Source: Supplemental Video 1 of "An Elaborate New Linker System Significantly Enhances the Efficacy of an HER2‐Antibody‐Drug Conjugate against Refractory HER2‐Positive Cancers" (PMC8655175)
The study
The authors build conjugates (LCB-ADCs) that join the HER2 antibody trastuzumab to the tubulin inhibitor MMAF through a new cleavable linker. They compare them with the approved conjugate T-DM1, which carries the microtubule inhibitor DM1, in cultured cancer cells and in mouse tumour models.

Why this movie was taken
It belongs to the live-imaging set of JIMT-1 human breast carcinoma cells, a line the authors use as low in HER2. The legend lists T-DM1, LCB-ADC2 or LCB-ADC3 at 0.25 µg/ml for 72 h. Which condition this file shows is not stated; with four files and three named drugs, one may be an untreated control. Single panel, greyscale transmitted light with a phase-contrast look; no fluorescent marker is mentioned. The small text at the frame edges is not legible enough to use. Frame interval and scale are not given; many of the 2073 frames are repeats.

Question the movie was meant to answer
How do the shape, division, survival and number of JIMT-1 cells change over time in this condition?

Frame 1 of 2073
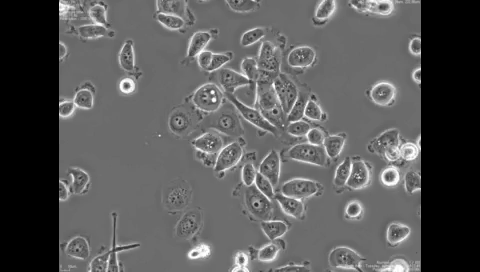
These JIMT-1 breast carcinoma cells are living as a sparse, adherent culture, with a loose epithelial island in the centre and singles and pairs around it, so they have ample room to migrate and divide. Most are interphase cells gripping the substrate: they are flat, oval or spindle-shaped, and in the thinnest ones dense nucleoli stand out inside the nucleus. Dark, ruffled flaps at many free margins are probably actin-driven lamellipodia, while neighbours within the island press together along straight borders. A few cells are round and strongly refractile; a single frame cannot separate mitotic rounding from loose attachment or death, although the irregular, clumped bright bodies near the lower edge are more likely dying cells. One island cell carries large bright inclusions, probably vacuoles or droplets.

Microtubules support polarity and vesicle traffic in these cells and must build a spindle at each division. In known ADC biology, HER2-bound conjugate is internalised and processed, typically in lysosomes, releasing a drug that disrupts microtubules; cells then stall in mitosis and may die or slip out undivided. Low HER2 should limit delivery, which is what the experiment tests. The treatment here is unstated, and this largely healthy-looking population is the baseline.

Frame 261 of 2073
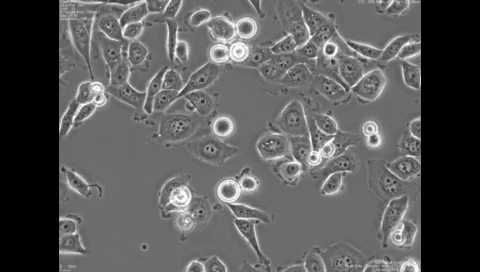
The population remains vigorous: JIMT-1 cells crawl, swap neighbours and divide. Polarised cells at the island's margins have spread outward, and late in the interval the island parts, opening bare substrate at its centre while the upper side of the culture becomes more crowded. Directed migration of this kind suggests that the actin and microtubule systems still work. A single round cell beside the inclusion-bearing cell splits into an equal touching pair within one sampled step, and the pair then takes hours to re-adhere; refractile pairs elsewhere fit recent cytokinesis too, so any drug present has not imposed a general mitotic block.

The inclusion-bearing cell keeps its droplets, whose number and size vary as they perhaps fuse and split, then rounds up. Two round cells later occupy nearly the same place and may be its daughters. In contrast, one round body in the upper island persists for hours without dividing. It lies within the outline of a flat cell, beside that cell's nucleus, and moves with it, so an engulfed neighbour or corpse is more likely than a cell arrested on top. Near the lower edge, flat cells carry bright clumped remains that they may also be engulfing. Death is local so far.

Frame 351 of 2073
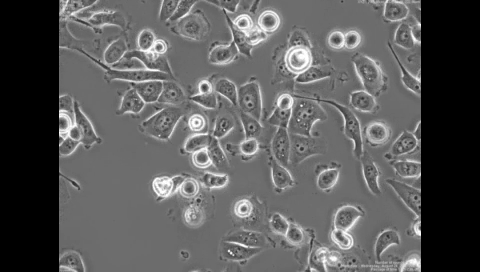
The population keeps cycling and migrating, so microtubules still serve most cells. Two sequences show division: in the upper right a single round cell becomes two equal round daughters, and near the lower edge a round cell gives a touching pair, apparently followed by flat sister cells as they re-adhere. Migrating cells have re-covered the substrate left when the island parted, and several trail long, thin tails, probably rear adhesions slow to release.

In the upper island, the flat cell that holds the round body suddenly retracts and rounds up around it. The body remains as a bright core inside the larger sphere, so this is probably a host cell entering mitosis with an engulfed cell or corpse inside. It is still round about two hours later, without cleavage.

Not every rounded cell completes the cycle. The crescent-shaped cell beside the dying remains also rounds up and stays round for about two hours, perhaps delayed in mitosis or poorly attached. On the right, a cleaved pair draws back together and becomes one lasting round cell, about as large as the original. Regression of the cleavage furrow fits best, leaving a probably binucleate cell, though overlap or loss of a partner is possible. These exceptions are too few to indicate a drug effect.

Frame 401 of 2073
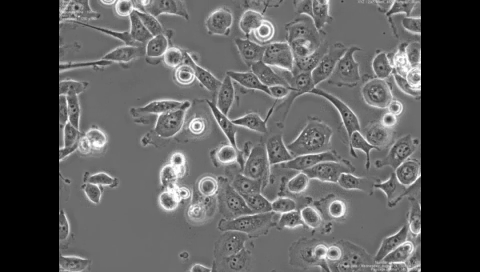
The culture still divides, re-spreads and migrates, but more stressed cells now appear beside the island. In the upper right, the two round daughters re-adhere and become flat, completing a division with normal spreading. Further down, a flat cell rounds up, stays round briefly and then splits into two equal round cells, which takes a working spindle and contractile ring.

In the upper island, the host cell that had rounded around its inner body elongates and cleaves into two, about two and a half hours after rounding up. Both daughters flatten, and one keeps the body, now a small bright remnant beside its nucleus, as a shrinking, digested corpse in a vacuole would look. Carrying a large internal body slowed this cell little, if at all, beyond a long mitosis. The lasting round cell on the right also flattens gradually as one cell, consistent with a binucleate product of failed cleavage.

Left of the island, the clumped cell is joined by bright, knobbly cells and fragments, probably blebbing and dying. Nearby, two smooth round bodies barely change; one sits within thin cytoplasm, perhaps on or inside another cell. Stress remains local, without population-wide mitotic arrest.

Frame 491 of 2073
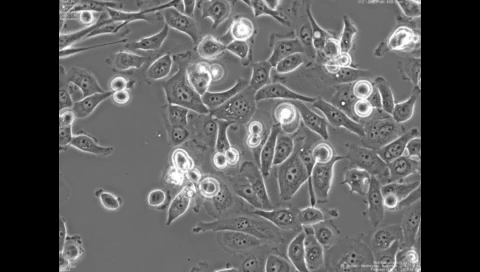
The JIMT-1 population is now dividing briskly, and most rounded cells that can be followed complete mitosis. The broad flat cell with bright granules retracts, stays round for a few sampled frames and then splits into two. A flat cell on the right of the island also rounds up and splits. Lone round cells on the left edge, at the island's centre and on its right become equal touching pairs. Such repeated, symmetric division requires functional spindles and cytokinesis, so effective microtubule poisoning in most cells is unlikely so far; brief rounding here mainly marks mitosis.

The small round daughters seen earlier on the right linger as a pair before flattening, so re-adhesion can lag well behind division. Division and migration together fill much of the island's bare centre.

Damage remains patchy: the blebbing cluster left of the island persists, its neighbouring smooth round body barely changes, and a bright, bubbly aggregate in the upper island may be dying or engulfed material. This fits an untreated culture, weak drug delivery or a delayed response.

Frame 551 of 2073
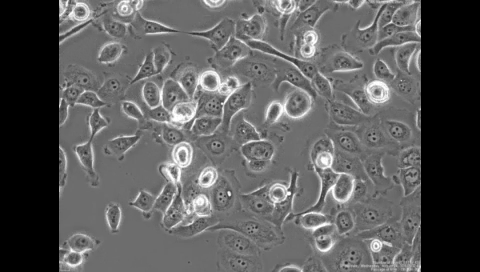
The JIMT-1 population keeps dividing and re-spreading, so spindles still work in many cells. One upper-right cell rounds up, stays round for several sampled frames, then resolves into a touching pair, most likely daughters. Sister pairs at the left edge and right flatten at different rates, showing how variable re-adhesion is. Polarised cells also advance into bare substrate on the left, and the sheet thickens on the right.

Two outcomes are less tidy. A round pair that probably came from the recent division at the island's centre drifts against the damaged cluster, where its two bodies merge into one refractile oval, roughly an hour and a half after cleavage. Furrow regression, leaving a binucleate cell, fits best, although fusion or overlap would look similar. In the upper island, a newly rounded cell meets what may be an already round neighbour, so that pair need not be sisters; one partner later becomes small and lobed, probably blebbing.

The cluster's loose, clumped debris dwindles, probably dispersed or engulfed, while its refractile oval body persists unchanged and the smooth round cell beside it, now round for about nine hours, still does not divide. Losses remain scattered, without general mitotic arrest.

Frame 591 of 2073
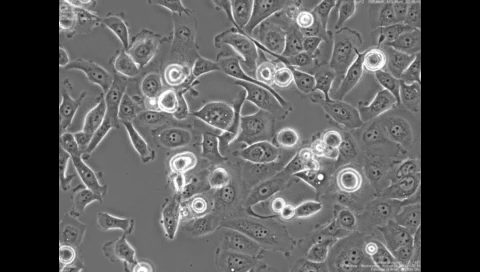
Cell cycling continues, but some rounded JIMT-1 cells are failing rather than finishing mitosis. The large, partly spread cell above the bare centre rounds up fully, then becomes two equal round cells within a few sampled frames, so its spindle and contractile ring probably worked. A new round cell below the centre also gives way to a small touching pair, probably daughters. The earlier upper-right sisters flatten quickly.

Other cells diverge. On the right, one cell rounds early and stays round without dividing, as does another at upper right; delayed mitosis is plausible, but chromosomes cannot be seen. Two round bodies over flat cells right of centre turn into blebbed clusters, suggesting apoptotic fragmentation. The merged oval beside the old debris loses refractility and settles as a single body, as a binucleate cell re-spreading after failed cytokinesis would.

A small cell in the bare centre appears to alternate between round and spindle-shaped, so rounding alone is not proof of mitosis. Migration elsewhere continues, arguing against a general microtubule block.

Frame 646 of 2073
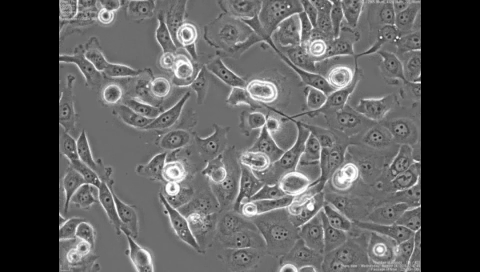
Most JIMT-1 cells still migrate and some still divide, but mitotic exit is now strikingly uneven. The round cell at the bare centre becomes a small touching pair that soon begins to re-adhere, a likely complete division. In contrast, the equal pair in the upper island draws into one capsule-shaped refractile body, so furrow regression or overlap has to be considered.

The cell that had stayed smooth and round beside the damaged cluster, for more than ten hours, abruptly loses its outline within one sampled step, leaving only granular material where it stood. Death after prolonged mitotic arrest or poor attachment is likely, although sudden flattening among the old debris is possible.

On the right, another cell that had been round for about two hours becomes two unequal bodies, then a bright lobed mass, as delayed, abnormal division or death would produce. The upper-right cell remains round, changing shape without clearly dividing. Below the centre, another rounded cell elongates, possibly entering anaphase.

Part of the right-hand "blebbed cluster" flattens into spread cells, so calling all of it apoptotic was premature; daughters can bleb while re-adhering. Rounded cells are no more numerous than before, which argues against a growing mitotic block.

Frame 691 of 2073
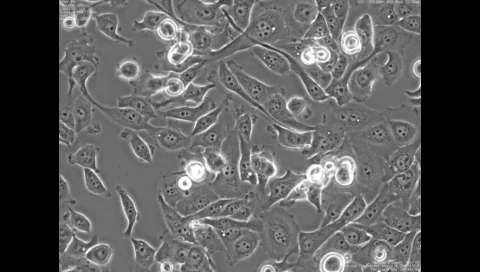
The JIMT-1 population is still completing divisions, alongside a minority of rounded cells that show no clear mitotic exit. Below the centre, the elongated cell I thought might be entering anaphase first rounds fully, then gives two equal round bodies, so the elongation was probably part of retraction into mitosis. Its likely daughters sit in a transient cluster with other round cells, and flat cells then spread beside it. The neighbouring capsule resolves into a pair that re-adheres over several sampled frames.

The upper-island capsule flattens rapidly, with flat cells where it stood; this makes furrow regression less necessary, since overlapping sisters would do the same, though a binucleate outcome cannot be excluded.

The rounded upper-right cell and the lobed mass on the right persist, while a large round cell near the lower right stays undivided, consistent with mitotic delay or poor attachment. Another cell near the centre rounds, then re-spreads without an obvious division, perhaps slippage or temporary detachment. Migrating cells elsewhere remain polarised, arguing against general microtubule failure.

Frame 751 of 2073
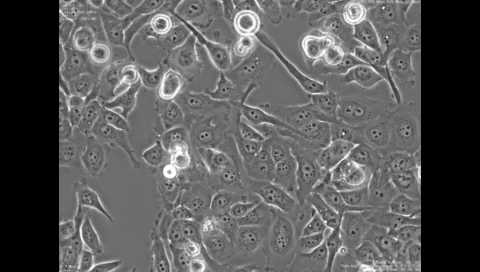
The JIMT-1 population is packing into a more continuous epithelial sheet at the centre and right, while several rounded cells at the upper margin still leave mitosis slowly or not at all. One upper-left cell stays round throughout and another loses refractility only gradually. The capsule-shaped neighbour becomes a large round body touching a smaller one, which later separates and turns lobed; unequal division, or blebbing of an overlapping cell, could explain this.

The lobed mass on the right partly flattens into a broad, compartmented body, so my reading of it as possible death is weakened; delayed re-spreading now fits better. Right of the old debris, a cell rounds for several sampled frames, then flat cells occupy its place, consistent with division or slippage.

On the left substrate, a spindle cell shortens, rounds briefly and re-spreads as one cell, probably remodelling its adhesions rather than dividing. The large lower-right round cell is lost at the frame edge, its fate unseen. Continued spreading and polarity argue against general microtubule collapse.

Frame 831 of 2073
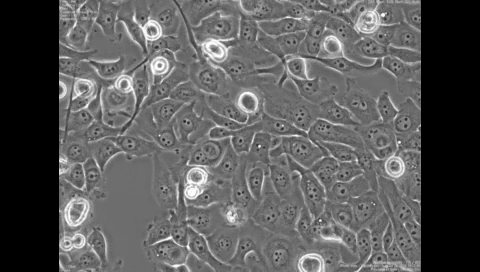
Mitotic outcome in the JIMT-1 culture is now split: some cells divide promptly while a minority stay rounded. Toward the lower right, a cell rounds, becomes two touching bodies and re-spreads within the interval, so its spindle and cytokinetic ring probably worked. In contrast, two neighbouring round cells at the upper left and another near the top stay refractile throughout without visible cleavage. That strengthens the case for prolonged mitosis, although poor attachment remains possible and chromosomes cannot be seen.

At the upper centre, one round cell and its small partner give way to three small bodies, which cluster and then look like a single oval. Multipolar division with failed cytokinesis would do this, but so would blebbing or overlapping cells.

Interphase cells extend toward each other and bridge the upper part of the bare gap, so polarity and motility persist. The damaged cluster changes shape but remains. An untreated culture or a partial, uneven drug effect both still fit.

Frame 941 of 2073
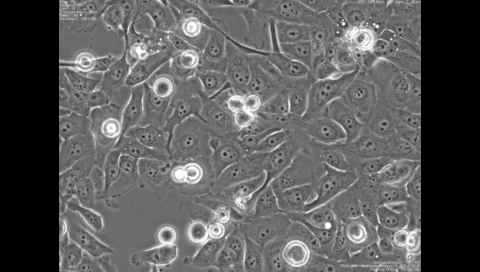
Prolonged rounding now ends in death for at least one JIMT-1 cell. Of the two neighbouring upper-left cells that had stayed refractile, one abruptly breaks into a granular, blebbed mass that later shrinks amid fragments, as expected of apoptosis, while its partner remains round throughout. A large round cell near the lower edge and the unequal touching pair above the bare gap also fail to re-spread. At upper right, a long-rounded cell gains a ragged halo of bright bubbles, possibly its own blebs or a dying neighbour's.

Delayed mitosis followed by death is what a microtubule poison can cause, so a partial drug effect gains support, though spontaneous mitotic failure remains possible without a control.

Spindles still work elsewhere. A newly rounded upper-centre cell soon becomes two equal round cells, but these stay round beside a third, irregular body. A two-lobed cell above them flattens promptly into likely daughters, and interphase neighbours keep migrating.

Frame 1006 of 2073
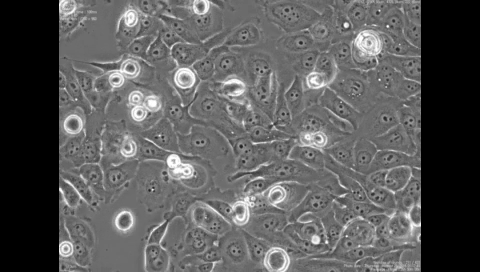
JIMT-1 cells enter mitosis in a burst, and many complete it, so any drug effect remains partial. Left of centre, a flat cell rounds fully and splits equally within a few sampled frames. Its neighbours also round and cleave, forming a crowded cluster of small bodies, one of them granular. Two round cells beside the bare gap resolve into pairs and flatten. One of these pairs now lies within a shared oval outline holding two nuclei: close sisters or a binucleate cell after failed cytokinesis.

The upper-centre trio mostly flattens, so its pair was slow to re-adhere rather than arrested. Toward the lower right, a long-rounded cell flattens without visible cleavage into a broad, compartmented area, consistent with slippage or missed division.

Failures continue: the upper-left round partner, the large lower-edge cell and the upper-right cell stay refractile, while the unequal pair becomes three lobes. The dying upper-left cell's remains compact and may now lie on or inside a flat neighbour, possibly engulfed.

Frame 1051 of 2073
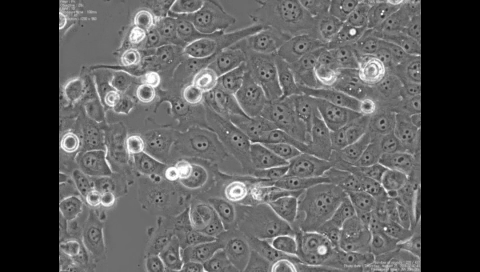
The JIMT-1 culture still divides and re-spreads, while the round cells that have lasted longest mostly do not recover. A solitary round cell on the bare left-hand substrate stays round, then becomes two equal, smaller bodies, probably daughters from a working spindle and contractile ring. They remain touching and round, so re-adhesion again lags. Above the bare gap, the surviving partner of the cell that died at upper left, round for about nine hours, finally gives way to a touching pair; very late cleavage is plausible, but an overlapping or newly rounded neighbour would look similar.

Refractile cells at upper centre and lower centre flatten into the sheet, consistent with mitotic exit or re-attachment. The crowded cluster on the left partly spreads, yet a round pair remains. Below it, a crescent-shaped cell rounds fully, with thin strands that are probably retraction fibres, and does not divide.

The upper-right and lower-edge cells stay rounded, and the lobed bodies beside the gap persist. This mixture still fits partial mitotic delay, without proving a drug effect.

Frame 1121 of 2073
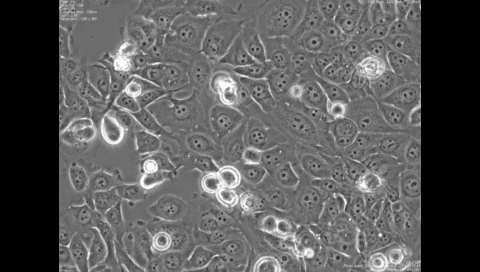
Prolonged rounding is now ending more often in apparent death, while many newly rounded JIMT-1 cells still divide normally. The upper-right cell, round for roughly 14 hours, loses its smooth outline and becomes a bubbly mass, and the rounded bodies at upper left collapse into a compact granular clump, although the topmost flattens. The touching pair at upper centre stays refractile for most of the interval, then abruptly becomes lobed; apoptotic blebbing fits, but daughters can also bleb while re-spreading. Mitotic delay followed by death is therefore better supported, consistent with partial microtubule poisoning but not specific to it.

Spindles still work elsewhere. Beside the bare gap, one cell rounds, splits equally and begins flattening; on the left, another divides and its daughters separate. A lower-centre cell divides after longer rounding, leaving a refractile pair.

Three round bodies at the left edge merge into a flatter, compartmented body: overlapping cells or failed cytokinesis. The flat oval cell beside the lobed bodies rounds up fully and keeps its size, so it has not yet divided. Its long-lasting refractile neighbour instead resolves into two bodies, probably a late division, and the three cells press together. The lower-edge cell remains round.

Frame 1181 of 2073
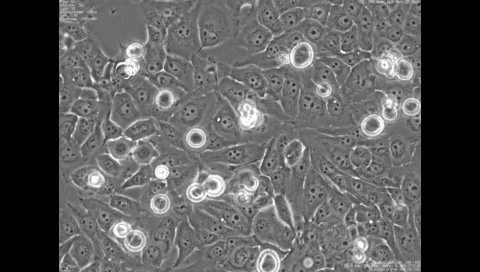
The JIMT-1 sheet closes most of its remaining bare gap while a new wave of cells enters mitosis, so growth still outpaces loss. The large oval cell at the gap's left edge rounds fully, stays round briefly, cleaves into two, and by the end both likely daughters are flat. A right-hand cell also rounds and then splits, though its pair has not re-spread. Several newly round cells appear across the sheet; one flat cell retracts within a single sampled step, as expected of rapid mitotic adhesion loss.

The gap-side cluster briefly forms a chain of four, suggesting further cleavage, but its middle bodies then resemble one larger cell: overlap or furrow regression. A cell below the lobed bodies rounds early and remains undivided.

The upper-centre lobed mass stays bright and granular without re-spreading, which now favours death over slow daughters. The left-edge compartmented body resolves into flat outlines, making overlap likelier than failed cytokinesis. The lower-edge cell remains round, so mitotic delay still looks partial.

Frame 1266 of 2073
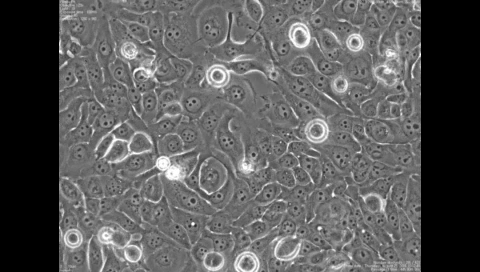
The JIMT-1 cells convert much of their earlier mitotic wave into new sheet, closing the upper-left gap, so spindle and cytokinetic function still prevail. Left of centre, one round cell cleaves and its likely daughters soon lie flat side by side with clear nuclei; the large upper-right oval and a cell below the old left cluster also become pairs and re-spread. A lower-left round cell appears to divide too, briefly making a trio.

Prolonged rounding has divergent outcomes. In the gap-side pair, the larger cell flattens as one broad, apparently mononucleate cell, consistent with slippage or re-attachment, while its partner shrinks into a bright, granular body, probably dying. The upper-centre lobed mass spreads into a broad, compartmented patch, with small flat cells there later, so my preference for its death was probably wrong.

The lower-edge cell remains round, and a newly rounded cell beside the remaining gap has not divided. Delay is still partial, without wholesale arrest.

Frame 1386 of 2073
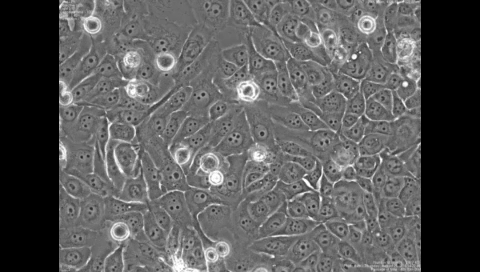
Most JIMT-1 cells entering mitosis still finish it and re-spread, building an almost continuous sheet across the central gap. The large upper-right oval becomes a pair and flattens quickly. The round cell right of centre stays round for about two and a half hours, then divides into two bodies that soon rejoin the sheet. At least two newly rounded cells nearby follow the same course, and another forms a touching pair near the lower edge. Their spindles and contractile rings therefore probably work.

The cell beside the former gap, in contrast, stays round throughout and ends with a scalloped outline, about six hours after it rounded up, so prolonged mitosis is plausible. A smaller upper-right cell also fails to divide.

The lower-edge cell, round for about 16 hours, turns irregular and slips to the field edge; a ragged, granular mass then appears there and does not spread, very probably its remains. Death after a very long arrest or failed attachment is the likeliest reading. The two granular upper-left masses persist, and a compact bright body left of centre never spreads, also favouring death. Mitotic delay remains selective, and untreated growth or weak drug action both still fit.

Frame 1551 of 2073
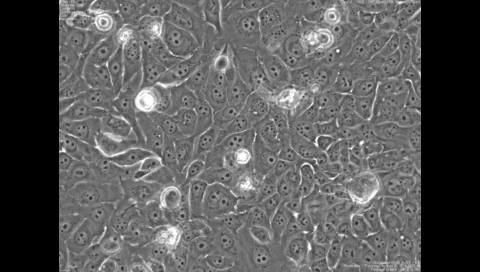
The JIMT-1 culture is now nearly confluent and still dividing, but its longest mitotic delays increasingly end in damage. The scalloped round cell beside the former gap, round for about six and a half hours, becomes a bright lobed mass, then stays ragged and granular on the sheet without re-spreading. Prolonged mitosis followed by apoptotic blebbing fits best.

Spindles still serve other cells. A large round cell left of centre holds its shape briefly, loses refractility and is replaced by small flat cells with clear nuclei, so it probably divided, although the cleavage itself is hard to see. Below it, a smaller round cell elongates with a midline seam and flattens. Above, a cell retracts through a teardrop into a round form and within about half an hour is two smaller touching round bodies, a prompt division; one of them has largely flattened by the end.

On the right, a very large, compartmented cell rounds up late. It could be a polyploid cell from an earlier failed cytokinesis entering mitosis, though detachment is possible. The upper-right round cell stays refractile throughout, beside a granular body. The compact body near the centre also persists, probably dead. Partial drug action and spontaneous failure both remain possible.

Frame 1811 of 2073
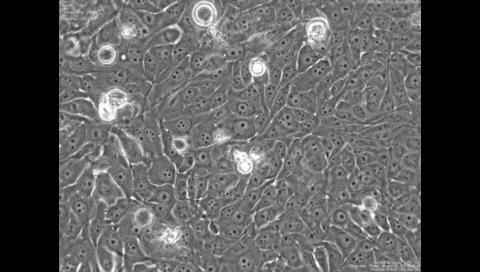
The JIMT-1 culture now behaves as a packed, motile epithelial sheet, where dividing and dying cells must be fitted into a full layer. The round cell left of centre stays refractile for about two hours, then flattens as one broad outline, so re-spreading without division, perhaps by slippage, is possible; several other round cells also flatten without visible cleavage. Near the centre, in contrast, a cell rounds fully and within about half an hour is two equal touching bodies, a clear division even in the full layer. The pair mostly flattens, leaving a bright granular patch beside it. The very large cell on the right also rounds further and then flattens, so a polyploid division or slippage are both possible.

Failures continue. The long-lasting granular bodies at lower left and upper right do not re-spread, and a right-hand cell breaks into bright fragments, probably apoptosis. The ragged mass beside the former gap disappears from its place, perhaps dispersed, shed or engulfed.

On the left, a broad compartmented cell gives way to bright lobed bodies, while neighbours stretch toward a focal point beside them, perhaps under actomyosin tension during extrusion. Another large cell rounds at the top. Crowding now also offers a drug-free explanation for some losses.

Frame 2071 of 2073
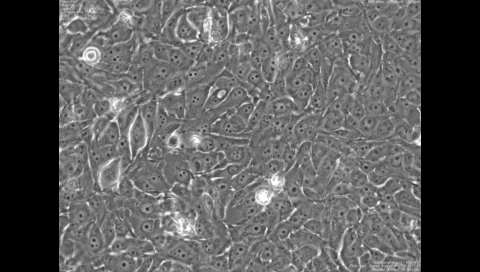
The JIMT-1 culture ends as a confluent, still motile sheet: growth has outpaced scattered loss, so any drug here did not stop the population. Most cells that were round clear quickly. The large one at the top cleaves into two touching round bodies before flattening, so spindles and contractile rings still work under crowding; those at upper right and lower left flatten, while a cell at upper centre passes through lobed and elongated forms. Near the lower edge an equal pair appears and soon re-spreads, probably daughters.

One upper-left cell stays round and smooth throughout, and by the end has been round for more than ten hours, consistent with mitotic arrest or poor attachment. The central round cell turns bubbly beside its granular partner, probably dying. The lobed bodies at far left collapse into a granular remnant, weakening support for extrusion. Two thick, lens-shaped cells nearby remain taut, perhaps squeezed by neighbours; a bright inclusion that appears and grows in another could be a vacuole or engulfed corpse.

Robust division with selective mitotic failure fits untreated growth or weak drug action.

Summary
JIMT-1 cells grew from a sparse epithelial island into a confluent, motile sheet. Flat interphase cells crawled, swapped neighbours and filled bare substrate. Cells entering mitosis rounded and became refractile; many then formed equal pairs and re-spread, which implies working spindles, contractile rings and adhesion recovery.

The frame clock is consistent with 72 h, one image about every 10 minutes. By frame 551 (19 h) divisions were frequent, though re-adhesion was uneven. A few cells were already exceptional: one stayed round from frame 293 (10 h) to 601 (21 h) and then vanished into granular material, and two cleaved pairs drew back into single cells. By frame 941 (33 h) another long-rounded cell had broken into an apparently apoptotic mass, and two others stayed round for about 14 and 16 h before losing their outlines. Mitotic bursts near frames 1006 and 1181 (35 and 41 h) fed closure of the gaps, nearly complete by frame 1551 (54 h). Loss stayed scattered to the end.

Microtubule-drug conjugates are known to delay mitosis; here most cells escaped any such block. Spindles and chromosomes were not visible.

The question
Partly answered. In this condition the cells multiplied to confluence: covered area rose from about half the field to all of it, and countable spread nuclei rose roughly 2.5-fold (about 50 to 130), an undercount when crowded, with migration into view possibly contributing. Isolated ovals and spindles became packed polygonal cells. A minority showed prolonged rounding, then blebbing, fragmentation or flattening without visible cleavage.

The companion movies give the contrast. One (Supplemental Video 4) also grows to confluence, with many round cells. In the other two (Videos 2 and 3) refractile round cells roughly double or triple by about 29 h, dead clumps build up and the substrate never closes, showing what effective mitotic arrest looks like in this line. This movie lacks that response. None of the four is labelled, so untreated culture and a weakly active conjugate both remain possible; in earlier work T-DM1 at 1 µg/ml still left 76% of JIMT-1 cells after 72 h [PMC3219209]. Individual failures here cannot be assigned to a drug.

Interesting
1. A round body lay inside a flat cell (frames 61–289), stayed inside as the host rounded (293), and was kept by one daughter as a bright remnant when the host divided (365–401). This looks like engulfment or entosis, so an engulfing cell can still complete mitosis; confidence is moderate. Mitotic rounding can itself drive entosis, and cell-in-cell structures are linked to mitotic index in breast tumours [PMC5505699]. Two-colour mixed cultures, lysosome labels and confocal sections would test it.

2. Mitotic fate varies widely between neighbours: prompt division, many hours of rounding, or death. Uneven HER2, drug uptake or pre-existing spindle defects could explain this. Long-rounded cells also occur in the other growing movie, so the variation need not be a response to this treatment. I am confident of the variation, not the cause. H2B and tubulin reporters in treated and untreated cells, then HER2 staining of the same cells, would separate these.

3. Two round pairs re-formed one round body after cleavage (frames 237–277 and 481–525), and each later flattened as one cell. Furrow regression would make binucleate cells and could feed the very large cells seen late (frame 1551); confidence is moderate for the merging, low for that link. Nuclear and membrane markers with lineage tracking would test it.

